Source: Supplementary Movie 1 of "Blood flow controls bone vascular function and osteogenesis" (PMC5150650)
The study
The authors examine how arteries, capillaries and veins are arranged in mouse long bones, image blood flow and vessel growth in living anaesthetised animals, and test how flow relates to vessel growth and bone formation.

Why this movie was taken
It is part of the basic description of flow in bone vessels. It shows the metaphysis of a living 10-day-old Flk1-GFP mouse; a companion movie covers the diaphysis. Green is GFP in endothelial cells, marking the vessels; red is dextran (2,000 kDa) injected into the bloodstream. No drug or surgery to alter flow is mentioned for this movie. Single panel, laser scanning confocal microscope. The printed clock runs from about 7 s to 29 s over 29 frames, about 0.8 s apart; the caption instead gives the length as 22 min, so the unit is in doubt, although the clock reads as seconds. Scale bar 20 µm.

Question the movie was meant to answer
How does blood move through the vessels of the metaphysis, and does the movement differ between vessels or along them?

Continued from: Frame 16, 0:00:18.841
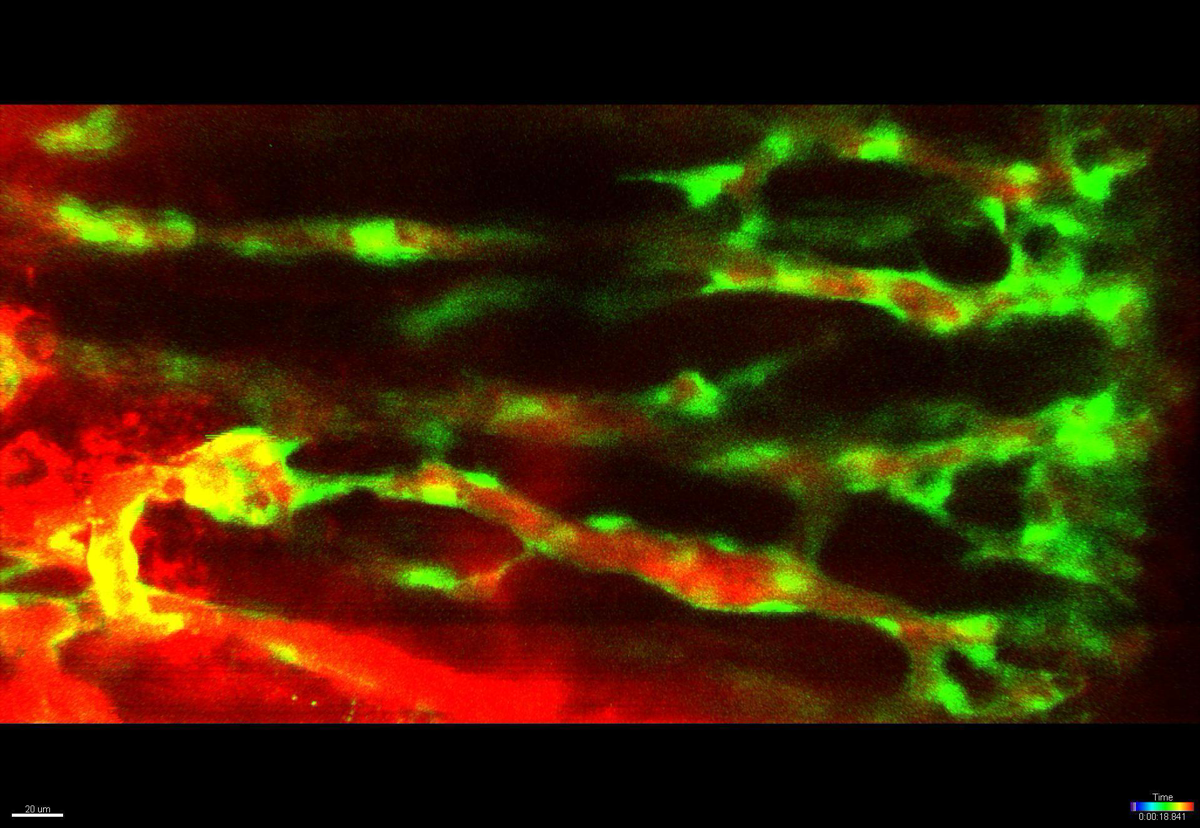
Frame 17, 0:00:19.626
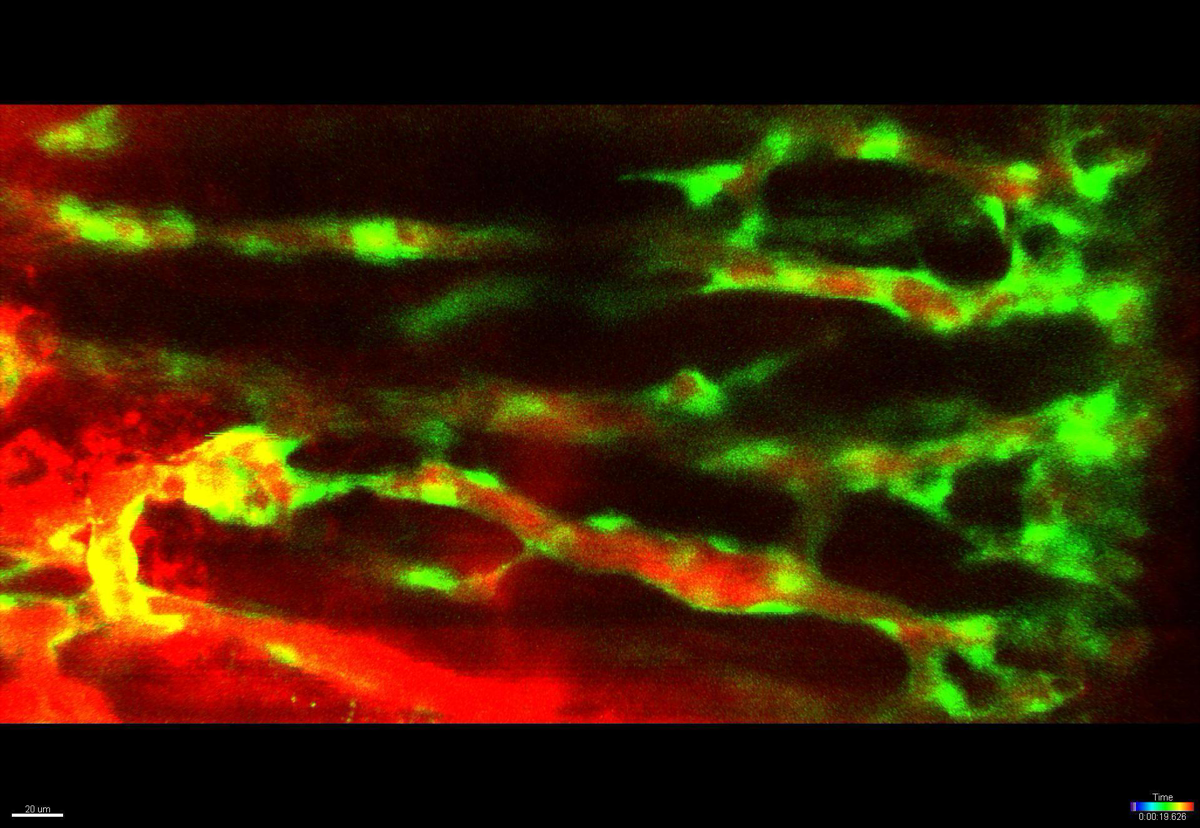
Blood cells now occupy the fork at the growth front. Shadows line the limb that runs on toward the front, and fainter ones lie in the limb that turns aside, so both are open to cells. Their direction cannot be assigned, because several alike shadows lie close together.

In the narrow continuation, the shadow near the junction lies about 5 µm closer to the marrow than before, and another further along has also shifted back by about 4 µm. Blood there may be starting to run away from the front, although one interval is little to go on. In the swollen part, a new single cell is entering from the marrow side.

In the upper column, the oval lumen looks more even because a different set of contents occupies it, and the short dextran streak beyond it varies as well. The streak's lumen is therefore probably perfused nearly to the front, while the brightest GFP-rich bulges still show little dextran.

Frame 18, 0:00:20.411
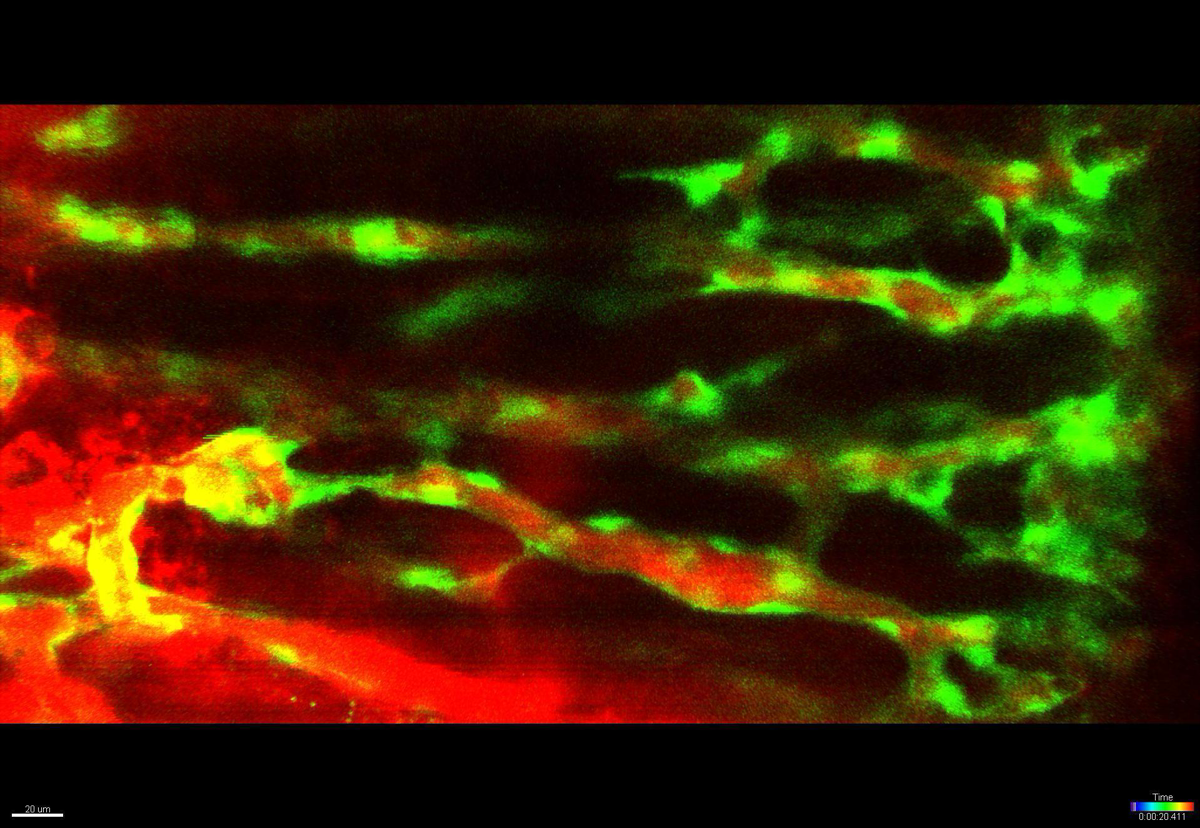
The single cell that entered the swollen part moves about 6 µm toward the growth front in 0.8 s, or roughly 8 µm/s, so inflow from the marrow side continues. In the narrow continuation beyond the junction, the remaining shadow shifts a further 5 µm or so toward the marrow, though it is faint. Two successive shifts the same way suggest a slow backward drift there, opposite to the flow upstream.

At the fork near the front, dark shadows remain at the branching point and in the limb that turns aside, again without a direction. The upper column's shadows are rearranged once more, and its short streak toward the front bulge persists. Plasma reaches the front by more than one column, but the neighbouring column shows almost no change in its dextran. It may carry few cells or slow plasma, or be too dim and out of focus for its cells to be seen.

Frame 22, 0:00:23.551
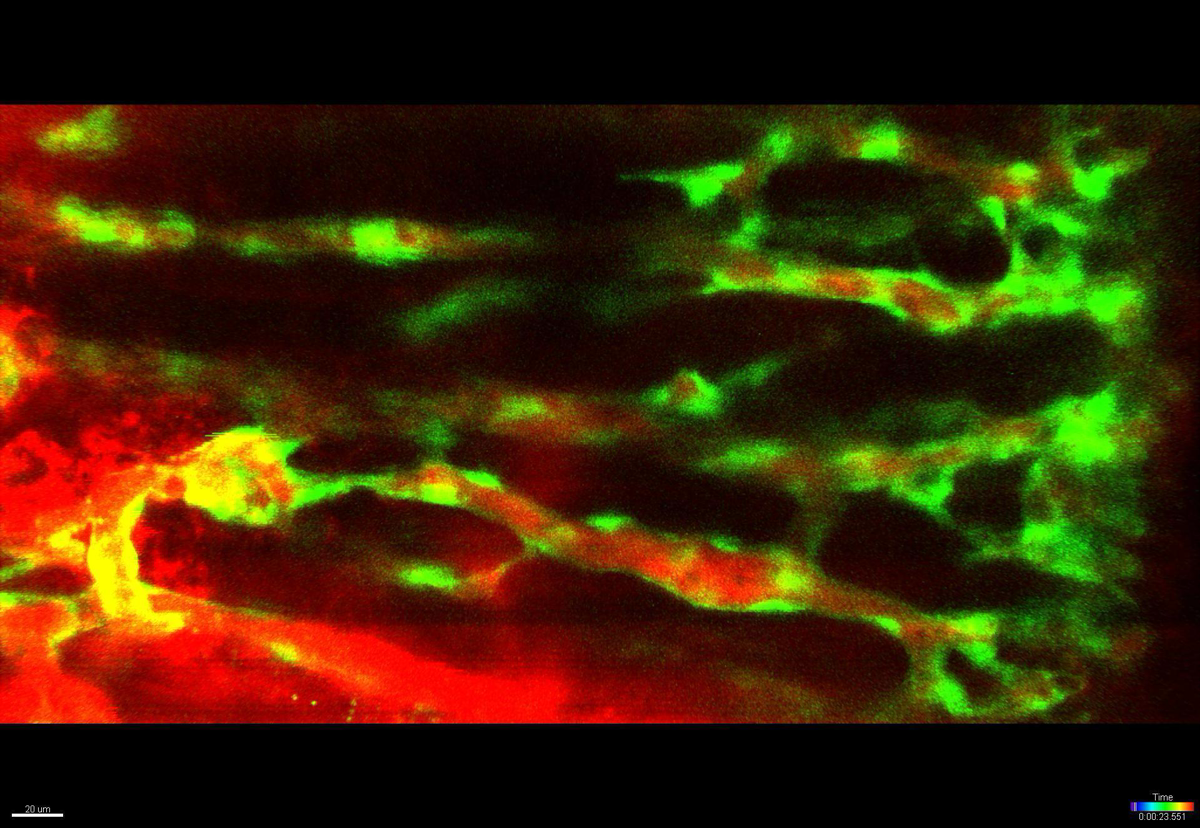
Blood cells move steadily through the widest column during these 3.1 s. The cell followed through the swollen part advances about 20 µm toward the front, or some 6 µm/s, and at least one more enters behind it at about 12 µm/s and slows in turn. The added mottling is this traffic. Cells are now sparser than in the dense train early in the movie, so the share of cells in this stream has fallen.

Shadows continue to appear in both limbs of the fork at the front, while the narrow continuation leading to it carries few. Blood may therefore reach the fork partly by another route, such as a loop through the front, but that path is not seen.

Beside the neighbouring column, GFP-marked endothelium keeps a small ring around a centre with little dextran, either a tissue gap within a tight loop or an endothelial pocket without plasma. Neither the ring nor the fine front processes extend or retract. Such stillness fits a clock in seconds.

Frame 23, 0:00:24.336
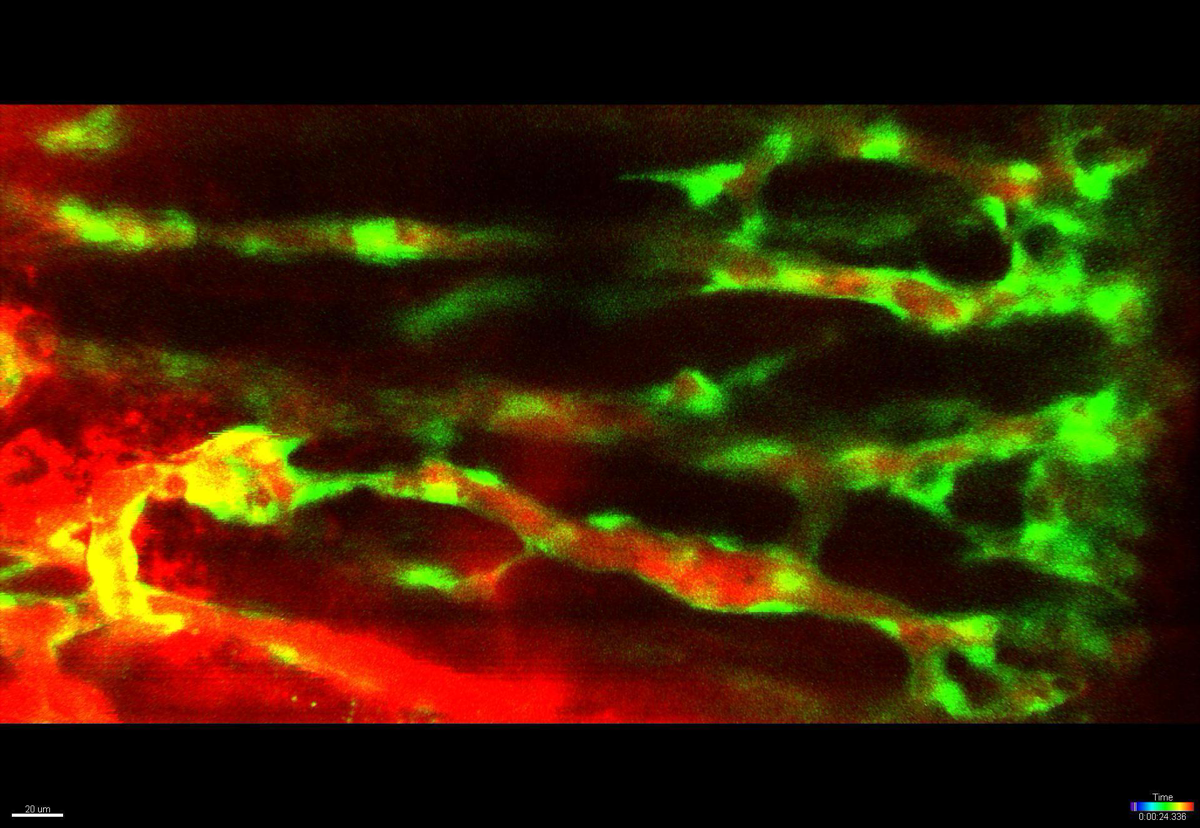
Two blood cells advance together toward the growth front in the swollen part of the widest column. The leading shadow, about 4.5 µm across, moves about 4 µm in 0.8 s, or roughly 5 µm/s. The one behind it moves about 9 µm, or some 11–12 µm/s. This is slow for a capillary, but it agrees with earlier cells in the same place, which also slowed on approaching the junction. Such slowing fits a wide lumen with a restricted exit.

The GFP-marked wall moves less than the cells and in a different direction, so tissue motion does not explain the shift. In the upper column, the dextran is redistributed without a match between frames, which implies faster or less orderly flow there. Cell-sized shadows remain in both limbs of the fork. The ring beside the neighbouring column and the faint cross-branch keep their form.

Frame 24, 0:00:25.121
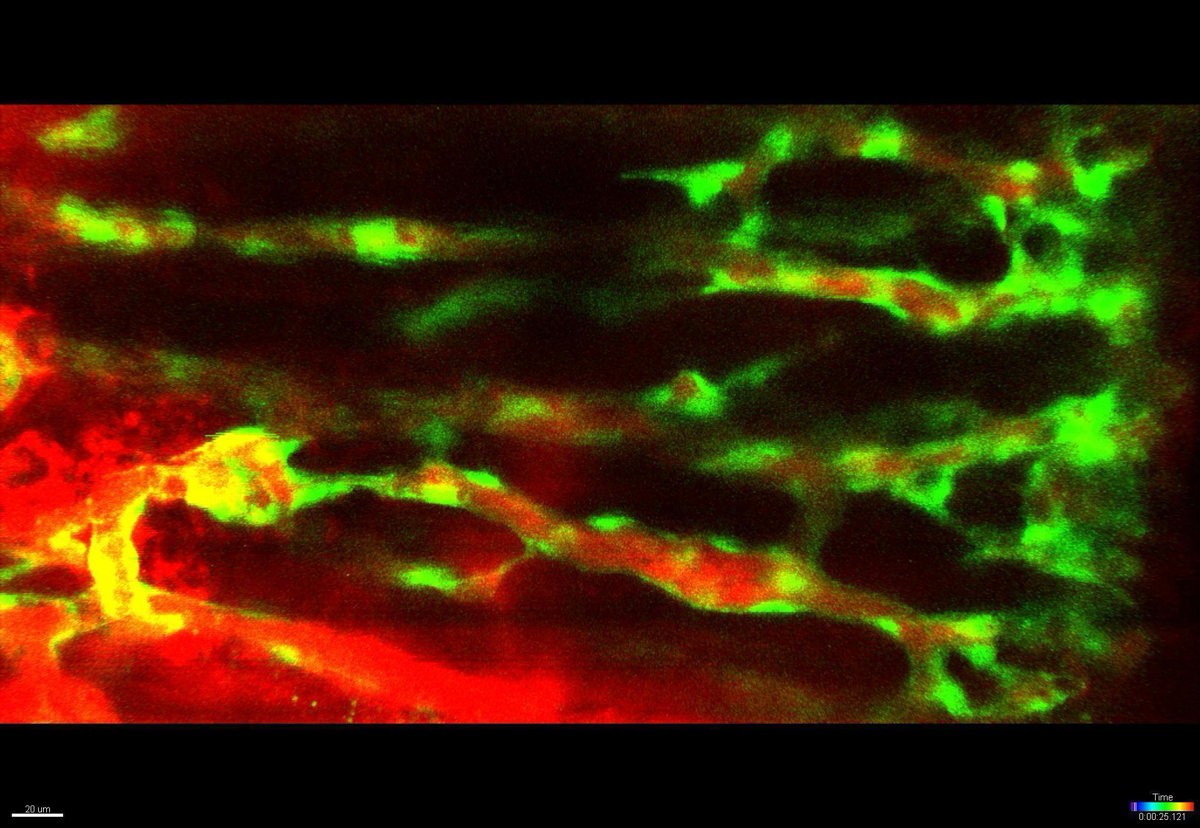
The leading cell in the swollen part advances again, by about another 4 µm toward the growth front. Its shadow is fainter than before, perhaps because the cell is leaving the focal plane, but it lies where a cell moving at about 5 µm/s should be. Three positions in line make one slow blood cell the best reading. Another shadow enters the swollen part from the marrow side, so the supply continues.

The dextran looks more even because the visible cells are few and faint, not because blood has stopped. The narrow continuation holds no clear shadow now, while the fork beyond it still contains several, including one further along the limb that turns aside. In the upper column the shadows take up another new arrangement behind the stable oval frame of endothelium. The ring and the cross-branch are unchanged.

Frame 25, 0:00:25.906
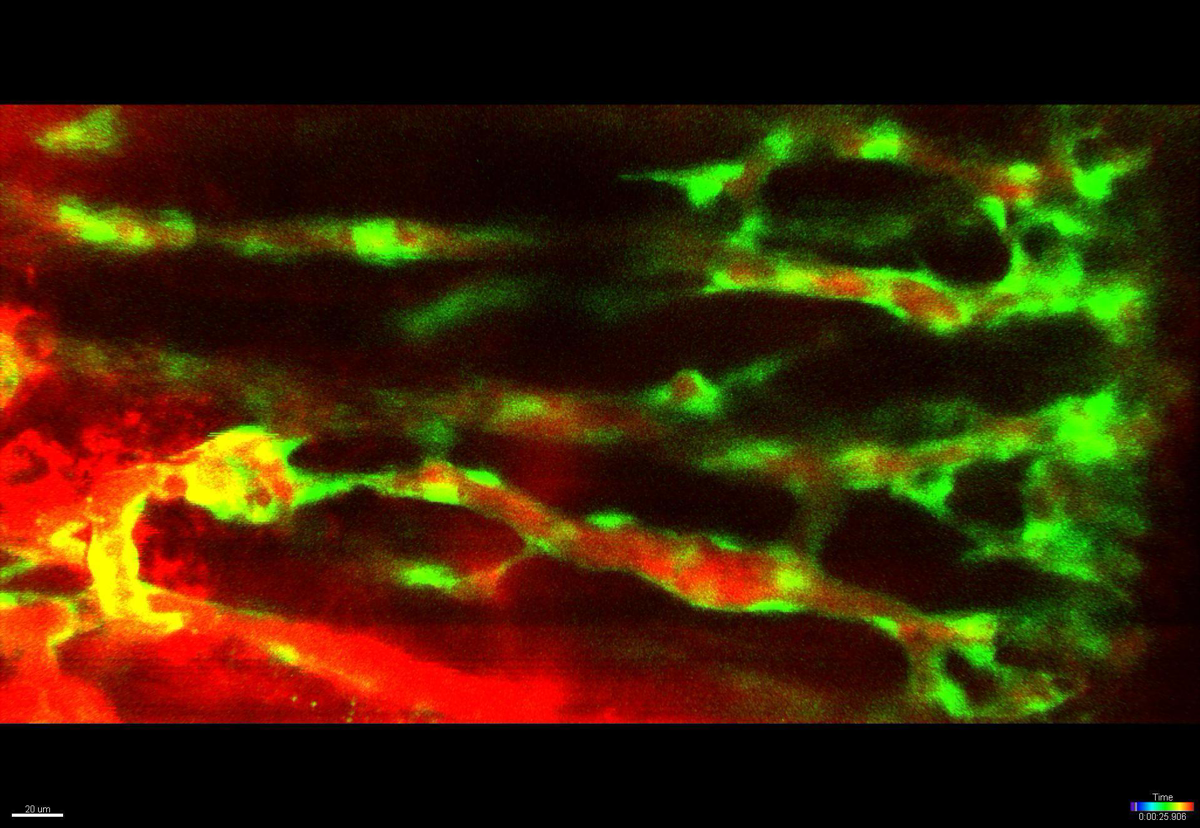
The newest cell in the swollen part moves about 12 µm toward the growth front, or some 15 µm/s, as earlier cells did before slowing in the wider lumen. The tissue also shifts by nearly a micrometre, probably with breathing or heartbeat, but far less than the cell moves.

Nearer the front, the column's narrow continuation reaches a fork, where dextran and cell-sized shadows occupy both limbs beside a dark tissue gap edged by GFP-marked endothelium. This fits a capillary loop through which blood could turn back at the growth front, though the whole circuit is not visible. A distinct shadow, about 5 µm across, now lies in the narrow continuation just short of the fork. It could have come from the fork or from outside the focal plane, and one frame gives it no direction. The cross-branch keeps its faint dextran.

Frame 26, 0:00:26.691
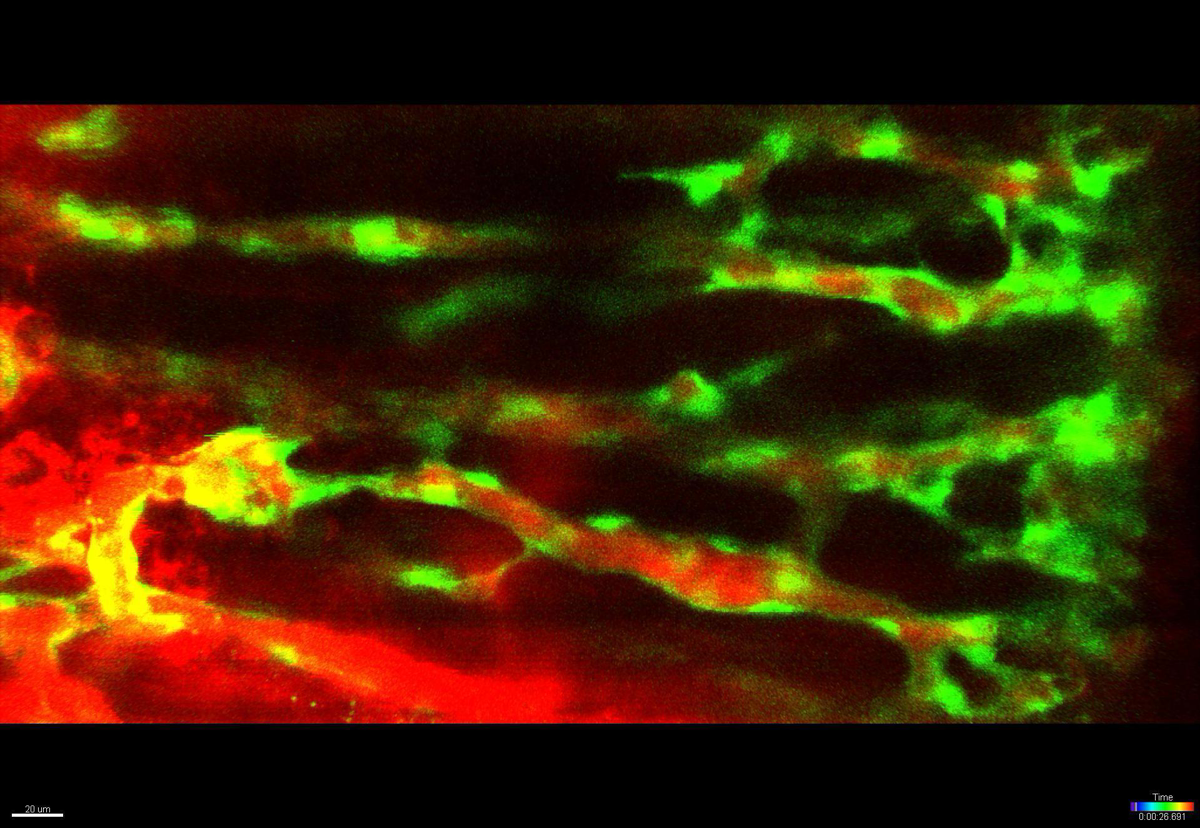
Blood in the narrow continuation now runs away from the growth front. The cell-sized shadow near the fork moves about 7 µm back toward the marrow in 0.8 s, or some 9 µm/s, with its size and depth unchanged. In the swollen part of the same column, a cell moves about 8 µm the opposite way, toward the front. The two streams approach the junction with the cross-branch from either side.

Tissue movement cannot produce opposite shifts within one column. Blood must therefore leave near the junction, by the cross-branch or an unseen vessel out of the focal plane, and pressure at the fork is probably higher than at the junction. One interval is short, so the backward movement needs to continue to count as flow.

In the upper column, the wall sharpens and shifts a little with tissue motion, but the dextran inside is also rearranged, well beyond what that motion explains. At the fork, shadows persist in both limbs.

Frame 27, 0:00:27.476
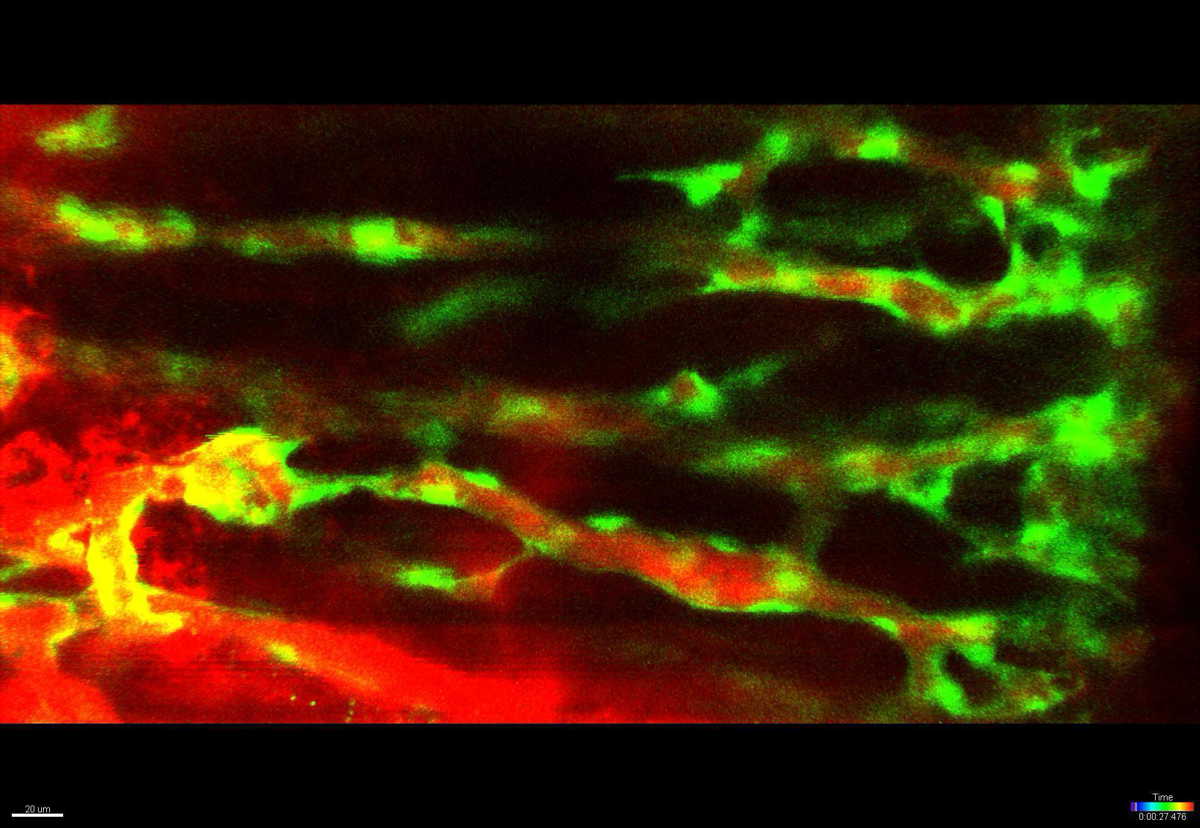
The backward flow in the narrow continuation continues. The same shadow moves nearly 10 µm further from the growth front, or about 12 µm/s, so two steps in a row now point toward the junction. A cell in the swollen part advances about 7 µm toward that junction from the marrow side. The widest column and its continuation therefore carry blood in opposite directions, although they form one unbroken lumen.

The upper column keeps its endothelial outline while its contents change again, and the neighbouring column, its ring and the cross-branch show no clear cell.

The tissue gaps between columns near the front have stayed dark for the 20 s watched, even beside lumens that carry dextran. The endothelium there is therefore not visibly losing this very large tracer on this timescale, although a slow leak, or passage of smaller molecules, would go unseen. The diffuse dextran at the marrow side was present from the start, so its origin remains open.

